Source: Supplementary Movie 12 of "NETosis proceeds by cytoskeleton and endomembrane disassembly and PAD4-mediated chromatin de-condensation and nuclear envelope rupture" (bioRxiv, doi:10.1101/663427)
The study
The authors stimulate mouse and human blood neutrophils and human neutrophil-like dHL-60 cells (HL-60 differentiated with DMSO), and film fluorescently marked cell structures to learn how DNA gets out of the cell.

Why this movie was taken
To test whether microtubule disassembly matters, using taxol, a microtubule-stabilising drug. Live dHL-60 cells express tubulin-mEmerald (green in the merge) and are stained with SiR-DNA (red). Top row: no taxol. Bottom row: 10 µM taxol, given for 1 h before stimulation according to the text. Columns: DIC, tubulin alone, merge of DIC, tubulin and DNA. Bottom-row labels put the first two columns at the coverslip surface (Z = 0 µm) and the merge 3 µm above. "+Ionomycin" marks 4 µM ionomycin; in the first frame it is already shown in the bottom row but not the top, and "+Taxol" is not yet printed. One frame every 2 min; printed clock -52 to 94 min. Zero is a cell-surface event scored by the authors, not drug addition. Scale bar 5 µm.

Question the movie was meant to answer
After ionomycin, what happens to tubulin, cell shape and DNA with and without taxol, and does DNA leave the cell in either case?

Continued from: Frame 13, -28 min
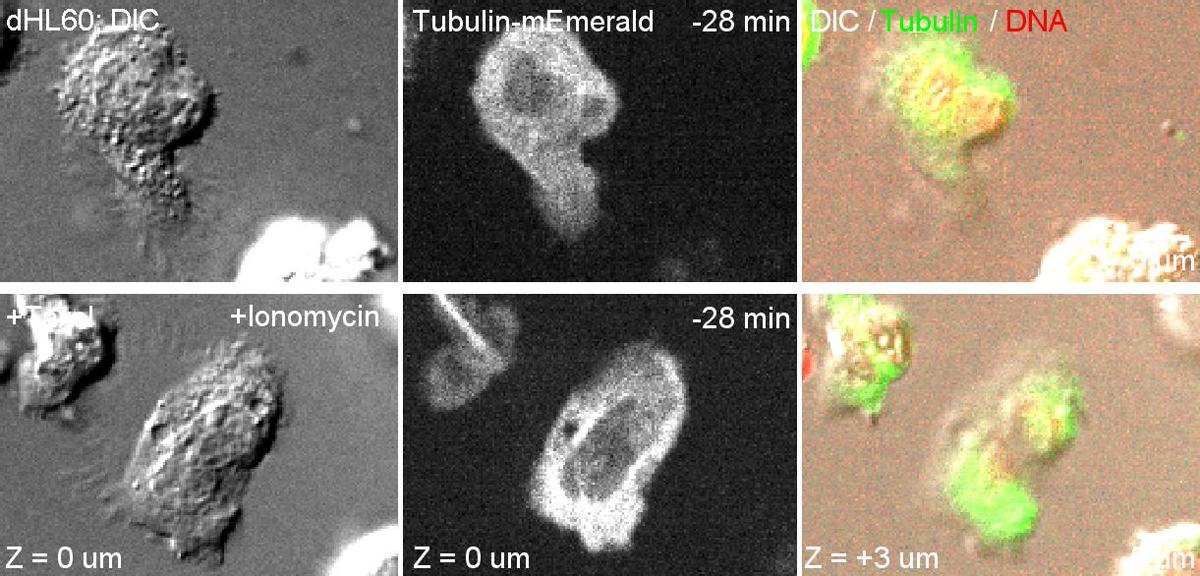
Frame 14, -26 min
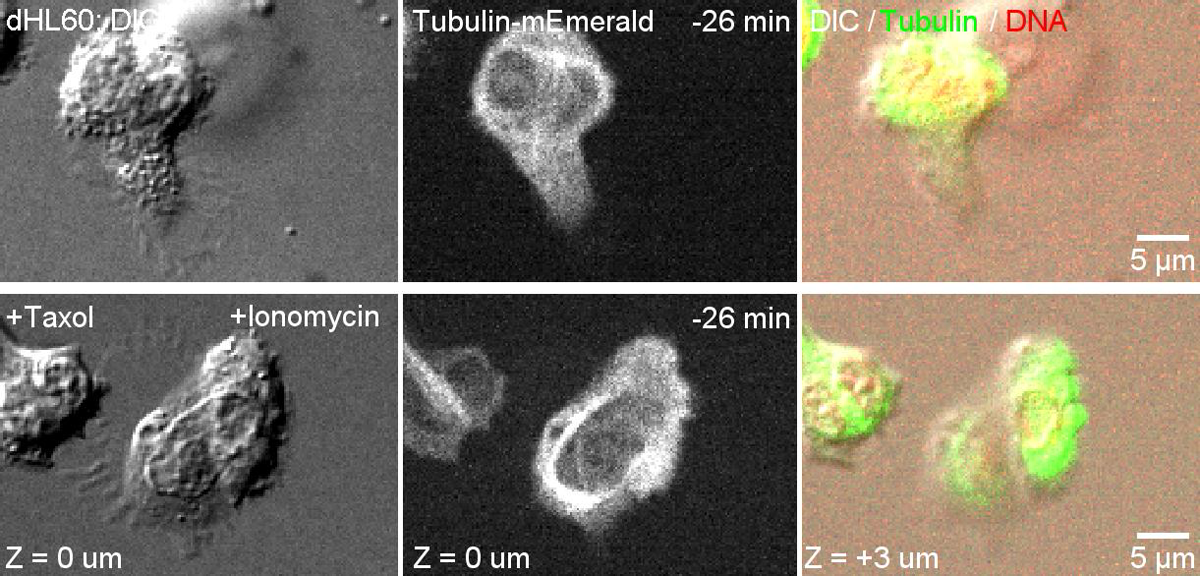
The taxol-treated cell has shifted its bulk from the tapered end to the opposite flank. It drew in most of the ragged margin, leaving thin fibres on the coverslip, while a steep ridge rose along the other side. At +3 µm, strong tubulin moved from the tapered end to that flank, and the former site is now dim. Actomyosin contraction is probably driving cytoplasm and bundles across the cell. Its microtubules still form a bright, curved band around a now wider, lobed nuclear gap, so polymer has been moved rather than lost. The neighbour flattened, yet its straight bundle persists between two nuclear lobes.

The untreated cell has drawn in its nuclear bulge and rounded up over a straighter tail. Tubulin again outlines two nuclear lobes with fine strands between them, so the evenness at -28 min was temporary. The faint, blurred disc beside it is probably an out-of-focus floating cell, not released DNA. DNA remains inside both tracked cells.

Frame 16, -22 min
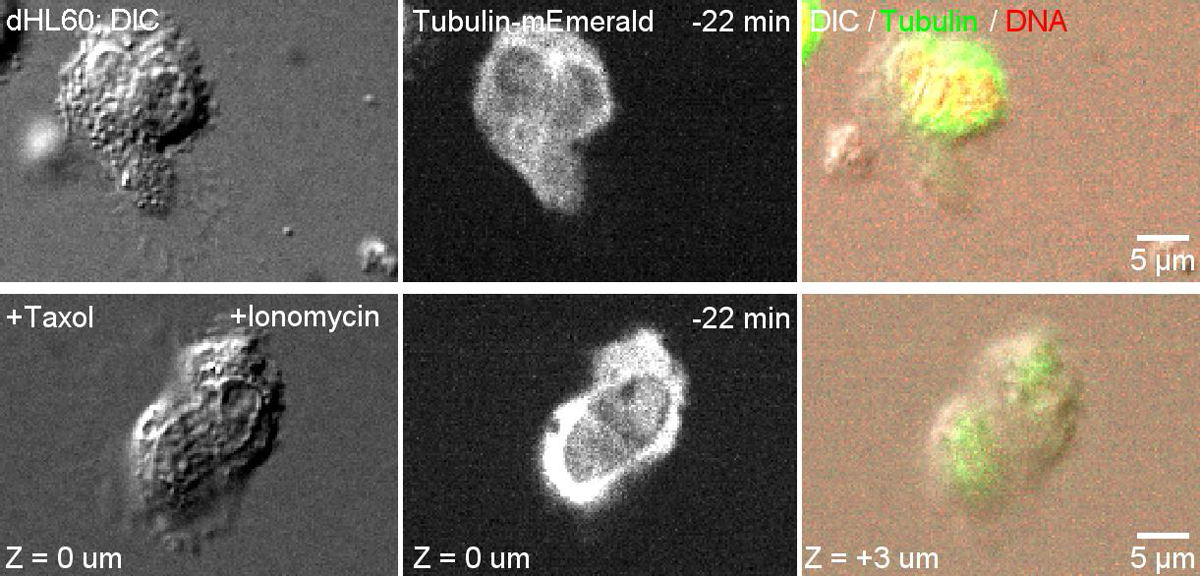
The taxol-treated cell has drawn in its margins and gathered its tubulin into a smooth, nearly closed belt around a two-lobed nucleus. A ragged lobe pushed out beside the tapered end at -24 min and was gone two minutes later, so the edge is still cycling. The belt is thickest at the tapered end, and separate strands can no longer be made out within it. Actomyosin contraction is probably squeezing polymer and tubulin-rich cytoplasm against the nucleus; a belt this bright cannot tell the two apart. The steep flank ridge has subsided, and tubulin at +3 µm has faded to two patches. Because the footprint shrank too, part of this fading and the brighter belt probably reflects a focus shift, not new polymer. The bundled neighbour has left.

The untreated cell briefly spread its tail into a spiky side lobe, then retracted it into a shorter taper as its body rounded up over its DNA. Tubulin still outlines both nuclear lobes and is brightest between them, so I see no disassembly yet. The blurred disc beside it has gone, as expected of a floating cell. DNA remains inside both cells.

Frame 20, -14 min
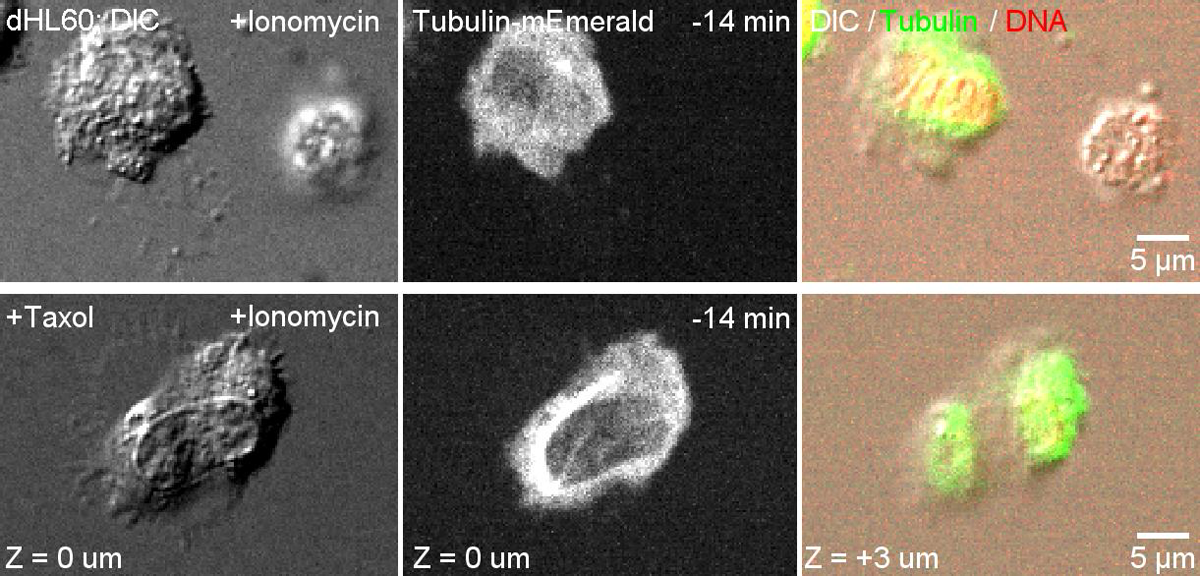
The untreated cell has now received ionomycin, first marked at -14 min, so its calcium response can only be starting. It kept its tail through -16 min, then drew it into a short stub on a broader, ragged body, leaving small remnants on the coverslip. Calcium-driven contraction is possible, but this cell retracted its tail before the drug too. Its two tubulin-free nuclear lobes have blurred into one shallow gap near the coverslip, yet a bright focus remains, so disassembly is not established. The granular round cell nearby has probably drifted in.

The taxol-treated cell has rearranged its nuclear lobes. The deep waist between them, plain at -18 min, gave way at -16 min to a longer oval outline, but folds persist inside it and a notch is visible at -14 min. The lobes have probably rotated or slid into line rather than merged, so this is not evidence of chromatin loosening. The tubulin belt has opened into a thick, hooked bundle along one flank, with fine strands crossing the nuclear region, so polymer persists. Another ragged lobe came and went at -16 min. DNA remains inside both cells.

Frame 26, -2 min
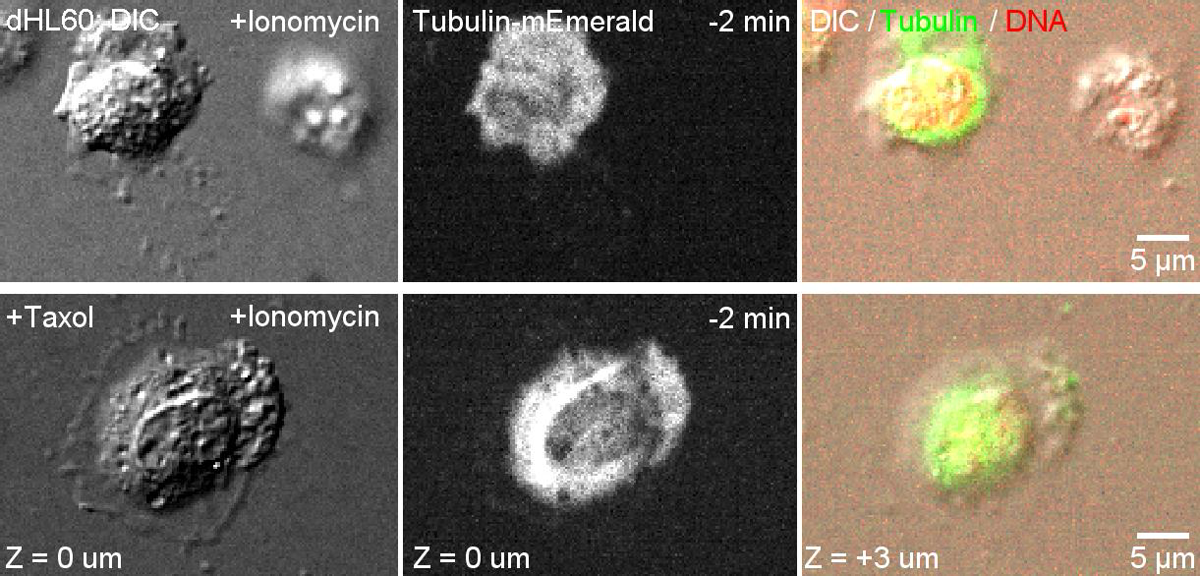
The untreated cell is gathering its cytoplasm upward over its nucleus, probably as ionomycin's calcium load drives contraction, and its microtubule array is becoming harder to see. The centrosome-like focus is still plain at -10 min and leaves a weaker spot at -4 min, while the rest of its tubulin is a grainy haze around a shallow nuclear gap. Disassembly may be starting. Rounding also lifts the array away from the coverslip plane, however, and curved bands return in the haze at -2 min, so loss of polymer is not established. The cell absorbed its tail stub, then raised its nucleus into a steep mound above a ragged base.

The taxol-treated cell has kept its hooked bundle, as expected if taxol holds tubulin in polymer. Fine strands across the nucleus faded, perhaps pushed aside. A deep nuclear cleft opened at -10 min and was still visible at -8 min, so the nucleus is still lobed; the outline later became rounder. A thin, tubulin-poor skirt, probably membrane, now fringes the cell. By -2 min a tubulin-poor gap divides the side lobe from the nuclear mound. DNA remains inside both cells.

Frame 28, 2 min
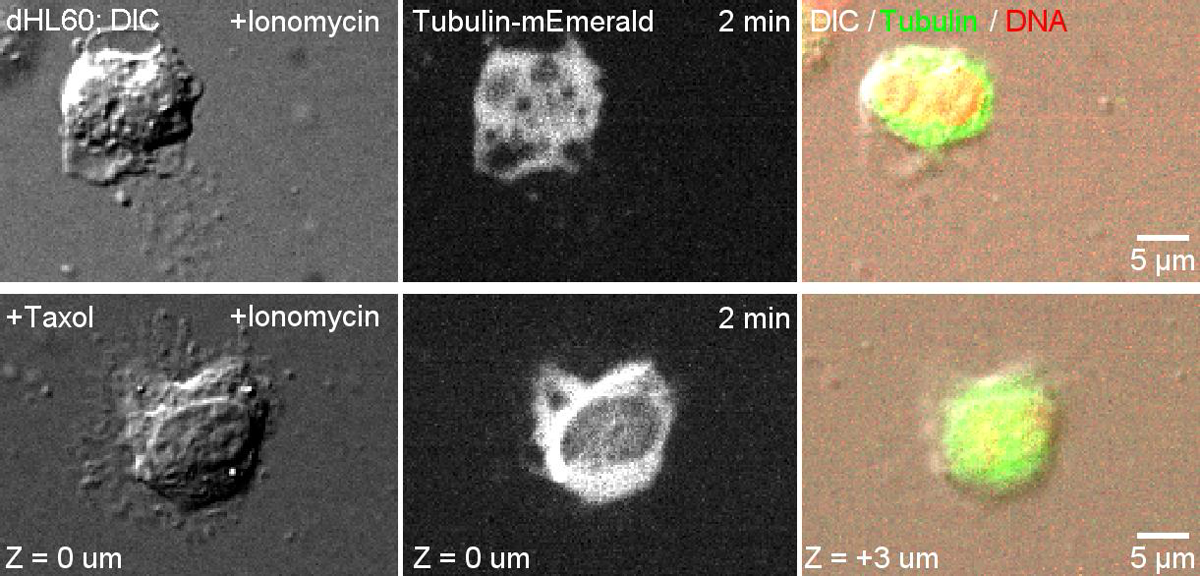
Both cells are shedding small specks from their margins, probably plasma-membrane vesicles, a known response to calcium overload and a plausible candidate for the event scored as zero. In the taxol-treated cell, the thin skirt had given way by 0 min to tubulin-poor specks around the body, which then contracted inside them; some specks may be fragmented retraction fibres. Around the untreated cell, fresh specks joined the few tail remnants at 0 min, some close to its base carrying faint tubulin, and by 2 min thin, angular membrane flaps stood at its base.

Its tubulin near the coverslip is a haze, now punctured by round gaps, probably vacuoles or large organelles, with no focus or strands resolved. That fits disassembly, although rounding still limits the view. Its DNA forms two plump lobes that tubulin still outlines 3 µm up, so the nuclear barrier holds.

The taxol-treated cell instead tightened its thick bundle and surrounding tubulin into a closed belt around a smoother oval nucleus, as the side lobe's gap closed. Membrane shedding therefore seems not to require microtubule loss. DNA remains inside both cells.

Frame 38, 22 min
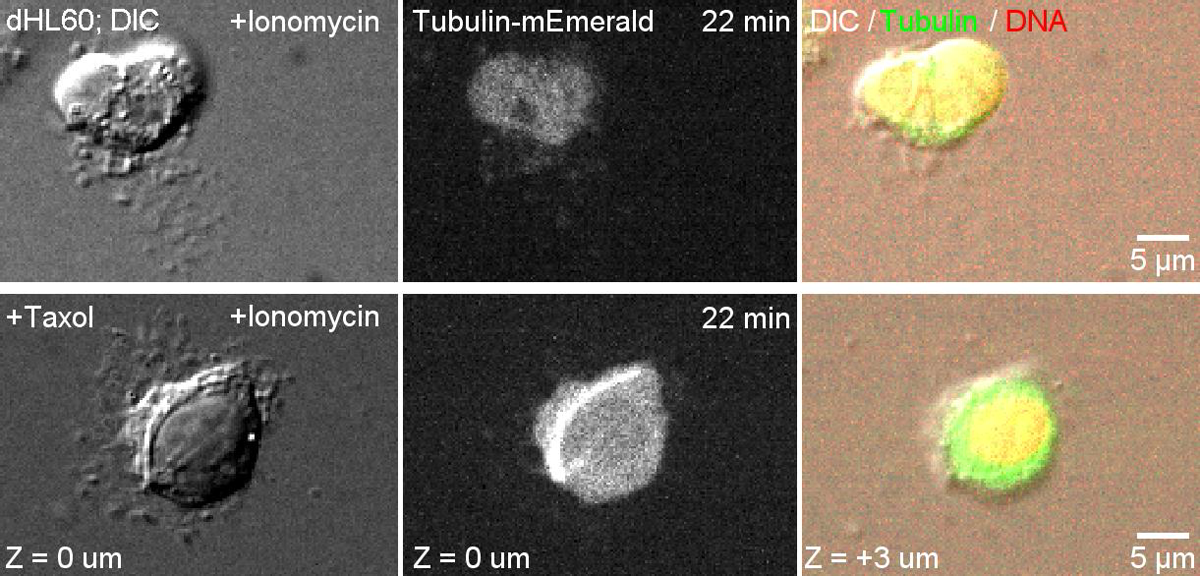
The untreated cell loses its nuclear barrier abruptly, the taxol cell gradually. Between 2 and 4 min tubulin floods the untreated cell's two DNA lobes, which had excluded it, as expected if the envelope ruptures; a sudden shift of the cell in focus is less likely because the mixing never reverses. DNA signal then spreads from just over half of the cell's section to about four fifths by 22 min, probably as calcium-activated PAD4 and calpain loosen chromatin and lamina (PMC6817590). Tubulin at the coverslip falls by about a quarter in that same 2 min step, then dims slowly, probably from redistribution into the nucleus and rising out of focus. It stays a haze around one small round gap, except for a small spot between the lobes 3 µm up from about 14 min, perhaps the centrosome. Tubulin-bearing specks left at its base fit shed vesicles or torn membrane.

In the taxol cell, the nuclear gap stays sharp until about 6 min, then fades as nuclear tubulin rises and surrounding tubulin falls by about a fifth each to 22 min. Exchange of free subunits through a leaky envelope fits; nuclear lifting could contribute. Its nucleus becomes smoother and its DNA clearer at +3 µm, but the DNA area is steady from 8 min and remains ringed by tubulin. One thick bundle persists while the rest of the belt blurs. No DNA has left either cell.

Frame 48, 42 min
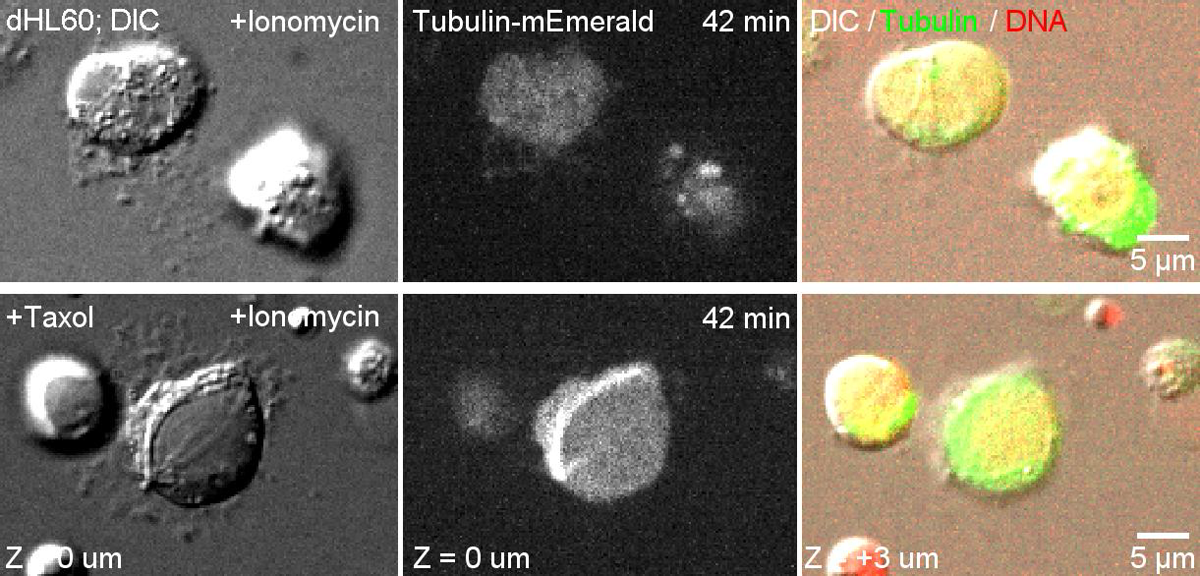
Chromatin in both cells keeps pressing toward the cell margin, probably as decondensation continues and the nuclear barrier weakens, yet it stays inside the cell outlines. The untreated cell is smoothing from two lobes into an oval; its section 3 µm up stays near 100 µm², so it is rounding rather than visibly enlarging there. Its DNA signal already fills about four fifths of that section and gains no more, the tubulin-rich crescent at its base has thinned, and the last small round gap has become hard to see. Tubulin remains a faint, even haze with no sign of the array re-forming, apart from the small persistent spot in the cleft between lobes, which may be its centrosome.

In the taxol-treated cell, the central DNA disc at +3 µm grows from about 24 min, by roughly a third, loses its crisp edge and by 42 min reaches the margin on one side. This could be chromatin entering cytoplasm through a ruptured envelope or a still-swelling nucleus pressed against the membrane. The thick bundle persists almost unchanged, so that remaining polymer has not prevented this expansion. The cell's footprint also barely changes: its earlier cycling has stopped, suggesting lost actomyosin activity. Drifting cells carry DNA signal offset from their bodies, probably from movement between exposures, so they are weak evidence of DNA release.

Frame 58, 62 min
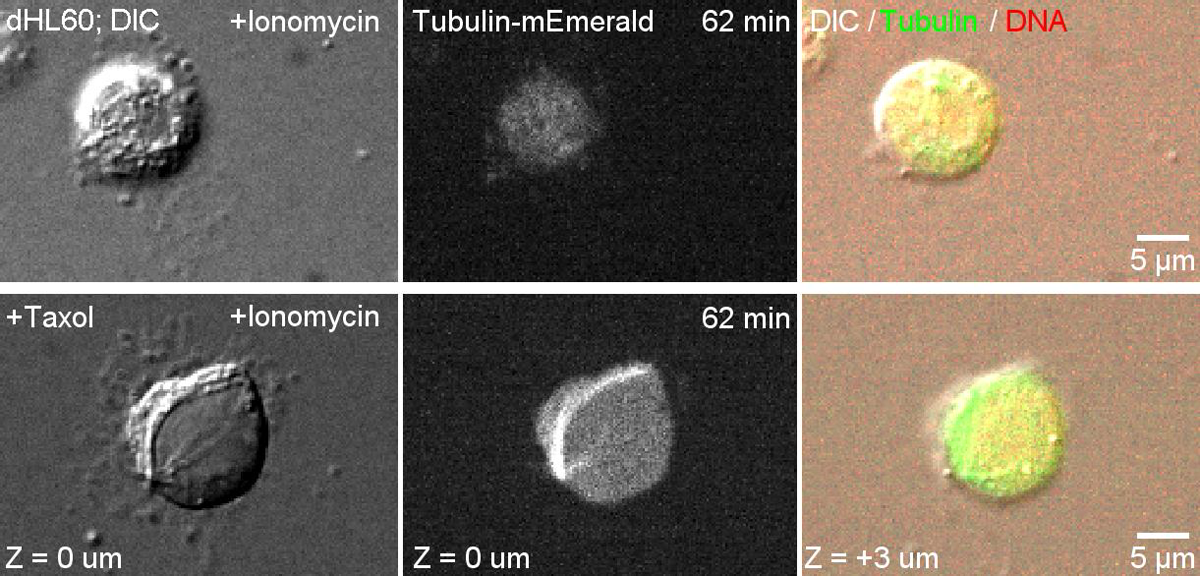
The untreated cell has rounded into a near-sphere, probably because its adhesions and cytoskeleton no longer hold it flat while chromatin fills it; in other neutrophils, rounding follows once expanding chromatin reaches the membrane (PMC6138659). The oval shortens steadily, is nearly circular by 56 min and changes little afterward. Its section 3 µm up stays near 100 µm², so this is a change of shape rather than visible swelling in that plane. Its tubulin patch at the coverslip shrinks as the footprint does, so some dimming reflects lost contact rather than lost tubulin. Specks stay where the old base lay, and small beads fringe the margin. DNA signal still reaches almost to its edge, and tubulin remains an even haze around the small spot near the old cleft.

The taxol-treated cell barely changes shape, and its thick bundle persists. At +3 µm, tubulin shifts from a ring to a broad crescent on the bundle's flank by about 52 min, while DNA occupies the opposite side up to the margin. Chromatin is therefore not mixing through the whole cell: stiff polymer or a remaining envelope may be confining it. No DNA has left either cell, so the plasma membranes probably still hold it.

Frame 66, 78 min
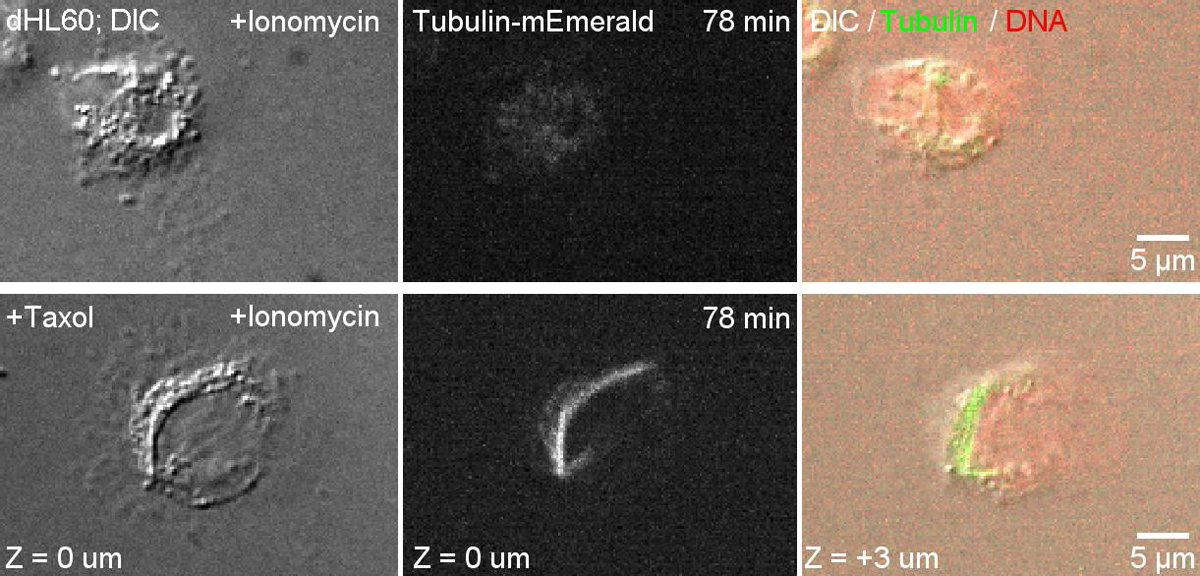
Both plasma membranes have ruptured, letting soluble tubulin out and chromatin through. The taxol-treated cell breaks first, between 64 and 66 min, and the untreated cell follows between 66 and 68 min, each within one 2 min frame interval after about an hour of chromatin spreading. In other neutrophils, chromatin swelling supplies the force for this break (PMC6138659). The untreated cell collapses from a near-sphere into a granular remnant with a thin lobe, and most of its tubulin haze vanishes, which shows that it was largely free subunits. The small tubulin spot near the old cleft survives, as a centrosomal remnant should.

In the taxol-treated cell, the haze over both nucleus and cytoplasm washes out, so much of its earlier belt was soluble by now, while the thick bundle and its short side branch remain as insoluble polymer. DNA signal extends diffusely past one side of each cell's former margin; in the taxol cell this is the side away from the bundle. Stabilised microtubules therefore did not prevent DNA escape here. Whether they shield a flank is unclear, because the untreated cell, without a bundle, also releases DNA to one side, and in much the same direction, as fluid drift could cause. After 68 min little changes, as expected once pressure is released, with a basal outline still visible in the taxol cell.

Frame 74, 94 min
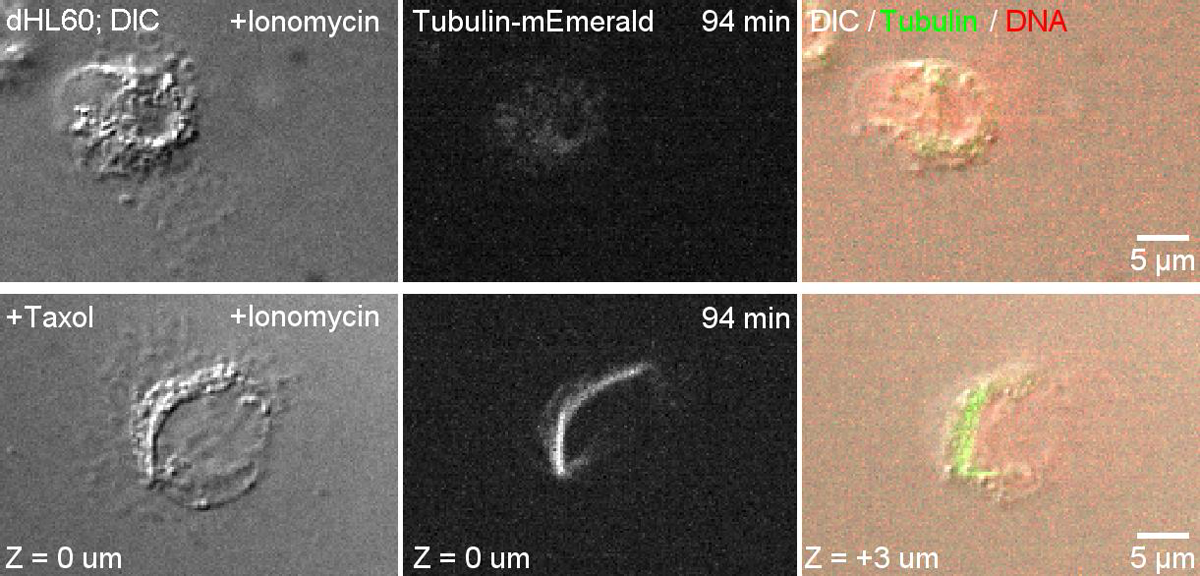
Both cells are now inert remnants: with their membranes open, they can no longer hold ion gradients or power shape change, so nothing swells, contracts or reseals over these 16 minutes. The taxol cell's curved bundle and short side branch keep their form and brightness without any living cytoplasm around them, as drug-locked polymer should. Its basal outline persists, and diffuse DNA signal still reaches past the former margin on the side away from the bundle, perhaps slightly fainter as chromatin thins, leaves the plane or bleaches.

In the untreated cell, the thin lobe shows a rounded, DNA-positive outline by about 80 min, probably from passive settling of loose membrane or chromatin. Its small tubulin spot stays in one place but dims gradually rather than all at once. It lasts to the end, which fits a centrosomal remnant slowly losing tubulin, although bleaching could contribute; the rest of the residual tubulin is grainy debris.

In this pair, DNA escaped with or without dissolving all microtubules, so complete disassembly is not required. Much of the taxol cell's other tubulin had become soluble, however, so a role for partial disassembly, or an effect on timing, remains open.

